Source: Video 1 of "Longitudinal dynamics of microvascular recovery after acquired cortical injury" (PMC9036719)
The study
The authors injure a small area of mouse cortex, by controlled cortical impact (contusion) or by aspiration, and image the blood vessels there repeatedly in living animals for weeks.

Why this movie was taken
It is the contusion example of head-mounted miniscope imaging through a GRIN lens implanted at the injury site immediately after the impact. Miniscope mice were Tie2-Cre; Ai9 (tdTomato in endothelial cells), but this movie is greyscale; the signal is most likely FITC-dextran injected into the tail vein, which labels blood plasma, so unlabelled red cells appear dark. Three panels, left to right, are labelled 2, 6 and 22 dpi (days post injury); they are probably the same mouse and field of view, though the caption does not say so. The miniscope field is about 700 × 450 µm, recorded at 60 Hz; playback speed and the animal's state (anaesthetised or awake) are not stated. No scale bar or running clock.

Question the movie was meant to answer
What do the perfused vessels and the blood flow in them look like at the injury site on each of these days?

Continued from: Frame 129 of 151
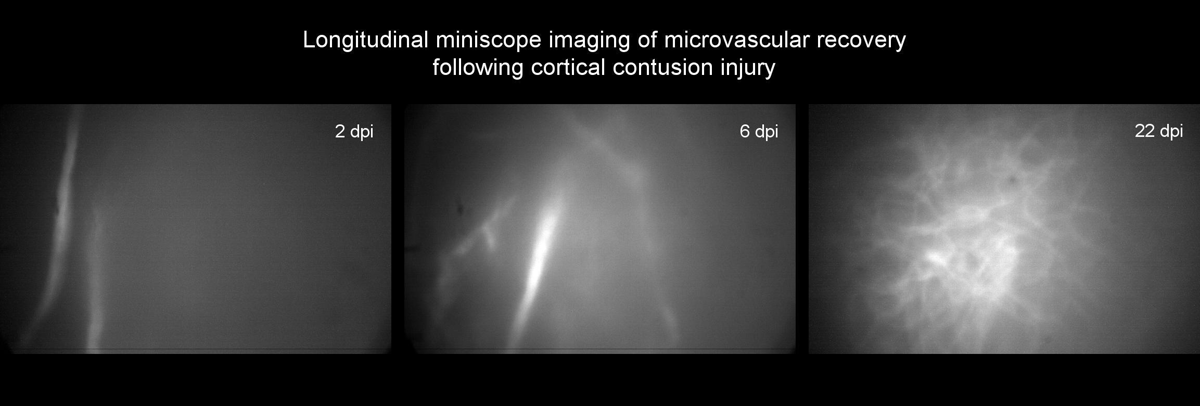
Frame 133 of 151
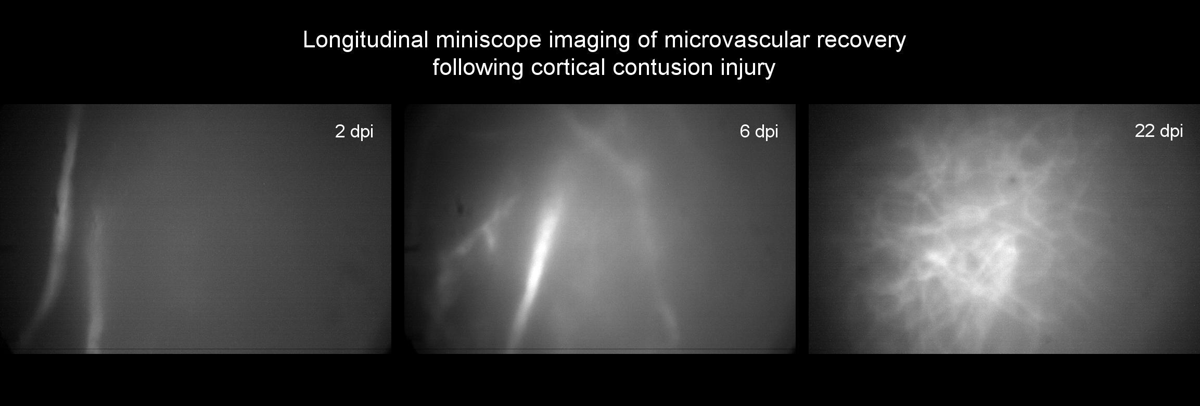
The new network at 22 dpi stays perfused, and the short segment at the core's edge loses the brightness it began with. It is brightest in the first frame, dims by the third and settles near its usual level. The core's dark gap is no shallower by the end, so blur does not explain the dimming well, and a return of red cells after a plasma-rich stretch is likelier. Vessels along the core's opposite margin do not dim with it.

At 2 dpi a broad plasma-rich stretch comes into the inner vessel as the interval ends, with blood there moving toward the field's edge at about 15 µm per frame. At 6 dpi stripes move along the dim vessel at about 30 µm per frame, and blood runs toward the junction of the thin branched vessel.

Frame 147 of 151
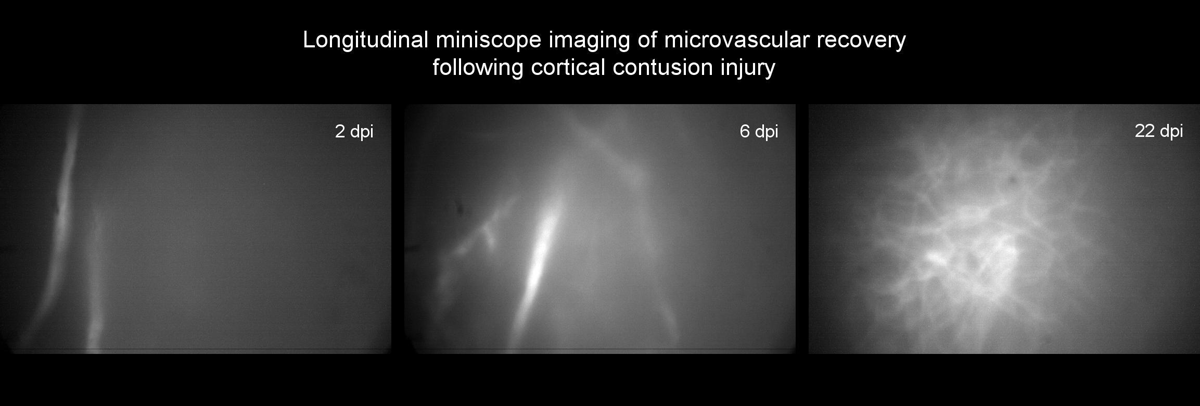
At 2 dpi a broad plasma-rich stretch travels the visible length of the inner vessel, from its faded inner end to the field's edge, at about 14 µm per frame, or roughly 0.8 mm/s if successive frames are 1/60 s apart. The outer vessel carries blood the other way several times faster. This pairing supports a venule beside an arteriole that survived the contusion.

At 22 dpi the short segment at the core's edge does not hold a steady brightness: it brightens, drops sharply for a few frames near mid-interval and recovers. A vessel above the core lights up just before that drop, and branches leading outward from the segment brighten as the segment darkens, so differently mixed blood is passing through neighbouring vessels in turn. The core's dark gap stays unfilled.

At 6 dpi blood keeps running toward the junction of the thin branched vessel from its short arm at about 14 µm per frame.

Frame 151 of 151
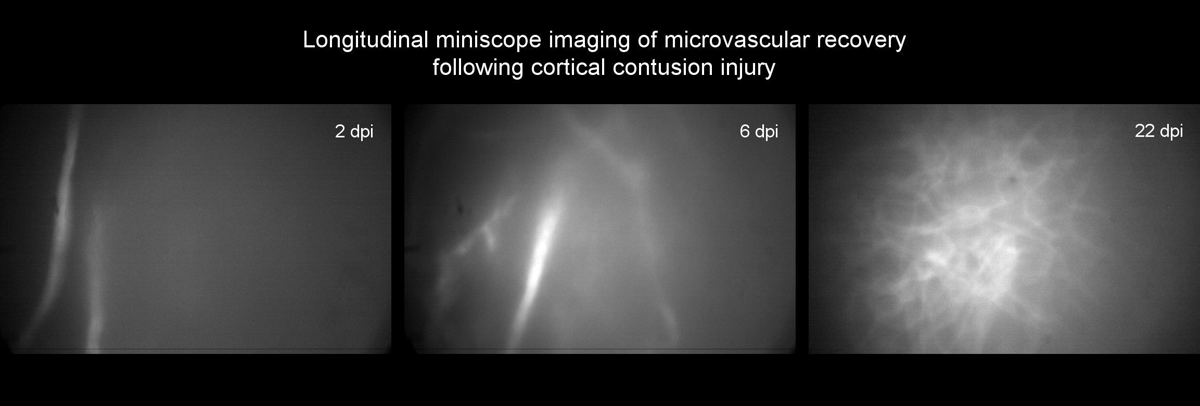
The network at 22 dpi ends the movie open, perfused and with its layout unchanged. The short segment at the core's edge dims modestly in the last two frames while the core's dark gap stays distinct, so red-cell-rich blood passing through is more likely than blur. At 2 dpi the broad plasma-rich stretch leaves the inner vessel at the field's edge.

Overall, blood flows at every age. At 2 dpi two vessels carry it in opposite directions, fast in one and slow in the other. At 6 dpi it pulses, streams along a dim vessel and converges in a thin branched one. At 22 dpi it moves through a dense network, dividing around at least one probable loop. The panels show far more plasma-filled vessels at 22 dpi than at 2 dpi, which fits functional revascularisation if the site is the same. I have called the 22 dpi network "new", but the movie shows filling and flow rather than growth, so reopened or previously out-of-focus vessels could contribute.

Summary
Cortical neurons depend on continuous blood supply, and a contusion breaks the vessels that deliver it. The tracer, most likely dextran in plasma, shows which lumens plasma reaches, and unlabelled red cells darken it as they pass. At 2 dpi only two long, wide, unbranched vessels are resolved, along one side. At 6 dpi a bright trunk, a thin branched vessel and fainter vessels are filled. At 22 dpi a dense tangle with radiating branches fills the centre. If the site is the same, this fits revascularisation; in other cortical injuries VEGF rises as vessels form (PMC6479775), though reopened or newly focused vessels could contribute.

Within each day the layout holds through frames 1–151 while the blood inside moves. Its contrast is only a few percent, so it is easily missed by eye. The clearest events are a plasma-rich stretch passing through a probable loop at 22 dpi (frames 9–14), a dark body carried along a thin vessel at 6 dpi (52–65), a train of slugs near the margin at 22 dpi (117–129) and a bright stretch crossing the inner vessel at 2 dpi (about 132–147). Playback speed is unstated, so speeds per second assume that successive frames are 1/60 s apart.

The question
The movie answers it: perfused vessels are few at 2 dpi, more at 6 dpi and dense at 22 dpi, and blood flows at all three ages. At 2 dpi the outer vessel carries blood at about 120 µm per frame (about 7 mm/s) and the inner one the opposite way at about 15 µm per frame (about 0.9 mm/s). At 6 dpi stripes move along the dim vessel at about 30–40 µm per frame in most intervals, slower past its bend, and two arms of the thin vessel flow toward one junction at about 12–14 µm per frame. The trunk pulses, but near-saturation and its speed leave its direction unclear. At 22 dpi vessels with trackable flow mostly move at about 40–65 µm per frame, in varied directions. Overlap leaves many others unresolved. Tissue movement does not explain the 22 dpi changes: small shifts and blur account for only about 1% of them.

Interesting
1. The two vessels left at 2 dpi are probably an arteriole and a venule, since they flow in opposite directions at about eight-fold different speeds, and arterioles are faster than venules in mouse cortex (PMC9191662). The flow is nearly certain, the identities moderately so. Labelling smooth muscle, or tracing both vessels to their sources, would test it.

2. Vessel brightness pulses about every 6 frames at 2 dpi and every 7–7.5 at 6 dpi, with no clear rhythm at 22 dpi. At 60 frames per second these are about 10 and 8 Hz, within the awake mouse heart rate of 8.1–10.6 Hz (PMC12822393). A cardiac origin is likely; whether damping at 22 dpi reflects smaller vessels or overlap is unknown. A simultaneous electrocardiogram would test it.

3. At 22 dpi blood appears to divide around a loop about 40 µm across and rejoin, and the network keeps unfilled gaps of about 20–25 µm in the core and 45 µm at the margin. The loop may be an immature vessel pair awaiting pruning. Confidence is moderate that it is a loop rather than a crossing, and low about pruning. Two-photon stacks of the endothelial tdTomato on later days, with hypoxia staining, would test both.

4. No vessel at 2 or 6 dpi can be recognised at 22 dpi. Early vessels may have been pruned or remodelled, or hidden by the network or a different focal plane. Confidence is low. Registered daily depth stacks would separate new growth from reopening.

